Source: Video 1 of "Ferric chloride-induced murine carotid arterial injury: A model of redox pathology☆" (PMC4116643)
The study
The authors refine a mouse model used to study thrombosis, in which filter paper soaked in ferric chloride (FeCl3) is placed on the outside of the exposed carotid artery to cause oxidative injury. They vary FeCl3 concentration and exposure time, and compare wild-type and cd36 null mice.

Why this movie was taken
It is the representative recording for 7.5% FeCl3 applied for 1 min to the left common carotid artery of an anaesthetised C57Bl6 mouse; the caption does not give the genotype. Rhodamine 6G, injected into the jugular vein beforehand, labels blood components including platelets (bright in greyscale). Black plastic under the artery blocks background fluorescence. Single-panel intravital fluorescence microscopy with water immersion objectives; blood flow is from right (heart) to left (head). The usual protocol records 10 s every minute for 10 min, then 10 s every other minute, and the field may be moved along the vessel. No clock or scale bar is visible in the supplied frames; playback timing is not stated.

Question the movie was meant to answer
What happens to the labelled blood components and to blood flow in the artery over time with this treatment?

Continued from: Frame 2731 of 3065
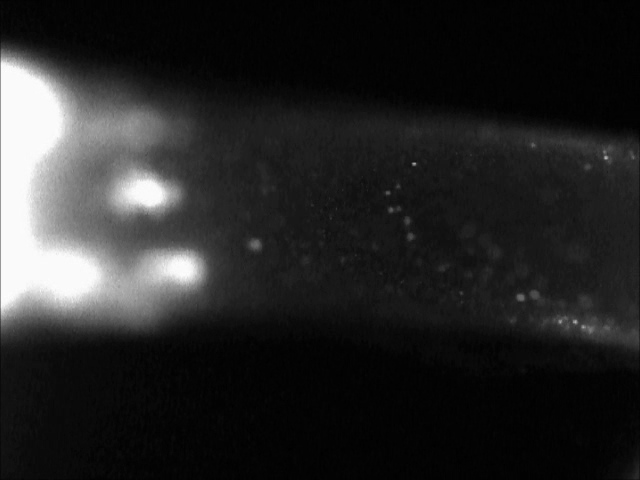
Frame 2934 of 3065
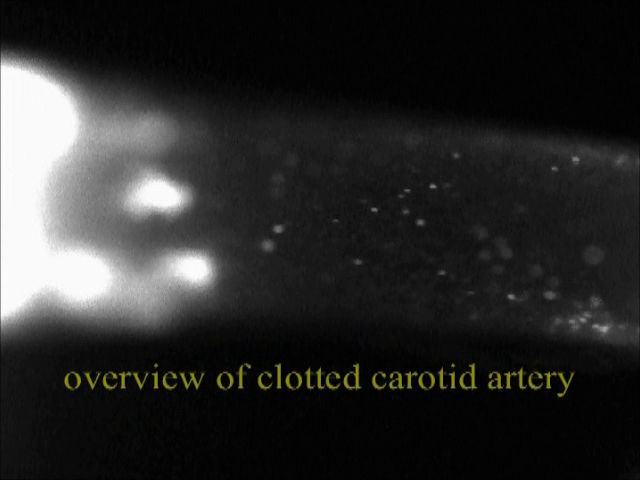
The plug has now effectively closed the artery: the caption reports that blood flow stopped at 11 min 45 s, and the cells upstream behave like a column of blood coming to rest. Before the caption, most cells that can be followed still edge headward; after it, no net headward drift remains. One small bright cell creeps headward toward the solitary cell beside the plug, its speed roughly halving and then halving again until it almost touches it. Blood delivered at arterial speed would carry cells past too fast to follow, so this creep is probably residual drift in a near-stagnant pocket, perhaps with slight seepage or compression of the plug.

The solitary cell keeps its place relative to the aggregates, even when everything rocks slightly together, which favours tethering over passive stalling, though dead water near the plug could also hold it. The plug shows no clear growth. Without flow to wash them out, thrombin and fibrin probably build up and lock it in place. Passage beyond the plug cannot be seen in this field, so occlusion rests partly on the caption.

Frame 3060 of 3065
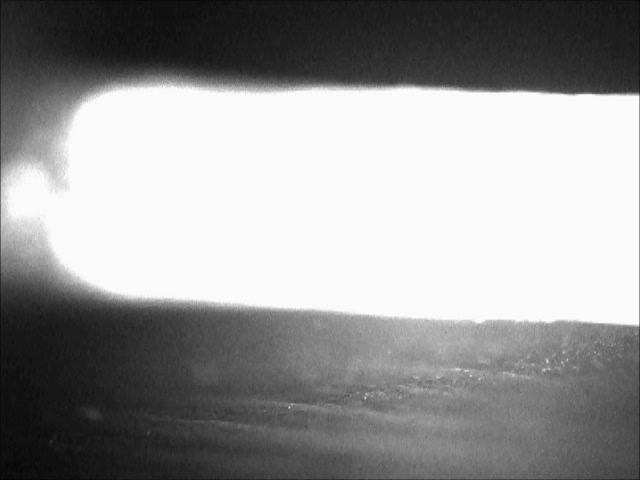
The artery now holds one long, anchored plug, and its headward end comes into view as the field slides toward the head. Labelled thrombus spans the visible width without a break for about three and a half vessel widths, then ends in a blunt, rounded tip with one bright aggregate at or just beyond it. That tip lies close to where the main-wall thrombus ended at 9 min, so the plug has mostly filled in sideways rather than run on far downstream, which fits recruitment confined to the injured segment.

The open wedge seen there at 9 min is no longer evident. Thrombus or trapped labelled cells may have filled it as flow failed, letting thrombin and ADP accumulate, but the signal and surrounding glow are also brighter now and could hide the wedge and inner channels.

At the heart-side face, the lumen aggregate sharpens into a ragged cluster fringed by small units, probably joined platelets or leukocytes. It and the nearby solitary cell shift with the plug, supporting attachment. No cells are seen passing beyond the tip, though haze limits that view. This agrees with the captioned stop in flow but does not independently prove it.

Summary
Ferric chloride turns a quiet artery wall into a surface that captures platelets. From other work, oxidative endothelial damage, adsorbed plasma and red-cell material, and thrombin probably drive this capture, while shear opposes it. Before injury the lumen held only diffuse rhodamine 6G signal. The first view after injury already showed a large, lumen-spanning thrombus, which opened up and lost labelled area within that recording. By 2 min most of it had gone, which the caption attributes to wash-away, and the wall-bound deposit was smaller still at 3 min. Thrombus then rebuilt: a one-sided mass reached about halfway across the visible lumen at 4 min, faced a second mass at 5 min, and spanned the visible width at 6 min. From 7 to 10 min the plug held without clearly advancing toward the heart, while its full-width part lengthened headward from about 1.4 vessel widths at 6 min to 1.9 at 9 min. At 11 min individual bright cells, captioned as leukocytes, crept headward upstream, indicating slow residual flow. The caption places flow cessation at 11 min 45 s, and net headward drift ended then. The final views show a plug about three and a half vessel widths long. Fibrin probably stabilised it, but was not labelled.

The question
The movie answers the question partly. It clearly shows labelled material accumulating locally, being mostly lost, then rebuilding into a persistent plug (frames 1, 120, 414, 764, 925, 1184, 1590, 2339 and 3060). Some early erosion was recorded, but the main loss and nearly all growth happened between recordings, so their rates and mechanisms are not seen. Flow is answered less well: the captions report difficulty observing it at 6 min (frame 1590) and cessation at 11 min 45 s (frame 2934). Upstream cells support this, because most that could be followed crept headward at 11 min and none did so on balance after the caption (frames 2731–2934). Saturated signal could still hide channels, and passage beyond the plug was never measured. One artery of unstated genotype cannot show how typical this is, or any effect of dose or CD36.

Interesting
1. The second thrombus held where most of the first was lost, and it grew partly along the wall that kept a small remnant. The remnant may be a fibrin-reinforced base that seeds tougher growth. I am confident of the sequence, but not of the cause. Continuous imaging with labelled fibrin and P-selectin, with or without a thrombin inhibitor, would test it.

2. The plug's heart-side face stayed nearly fixed from 6 to 10 min, while it closed headward until the full-width plug reached about as far as the main-wall thrombus had. Injury may set the upstream limit, and agonists or trapped cells may fill the downstream part. Confidence is good for the fixed face, moderate for the headward lengthening and low for complete filling, because of saturation. Mapping endothelial damage against the plug, with lower-exposure optical sectioning, would test it.

3. One bright cell beside the plug kept its place while another crept almost to it, slowing as it came. This could be leukocyte tethering to platelets through P-selectin and PSGL-1, or cells held in dead water. Confidence is low. Labelling leukocytes and platelets separately, blocking P-selectin, and tracking tracer beads would distinguish these.

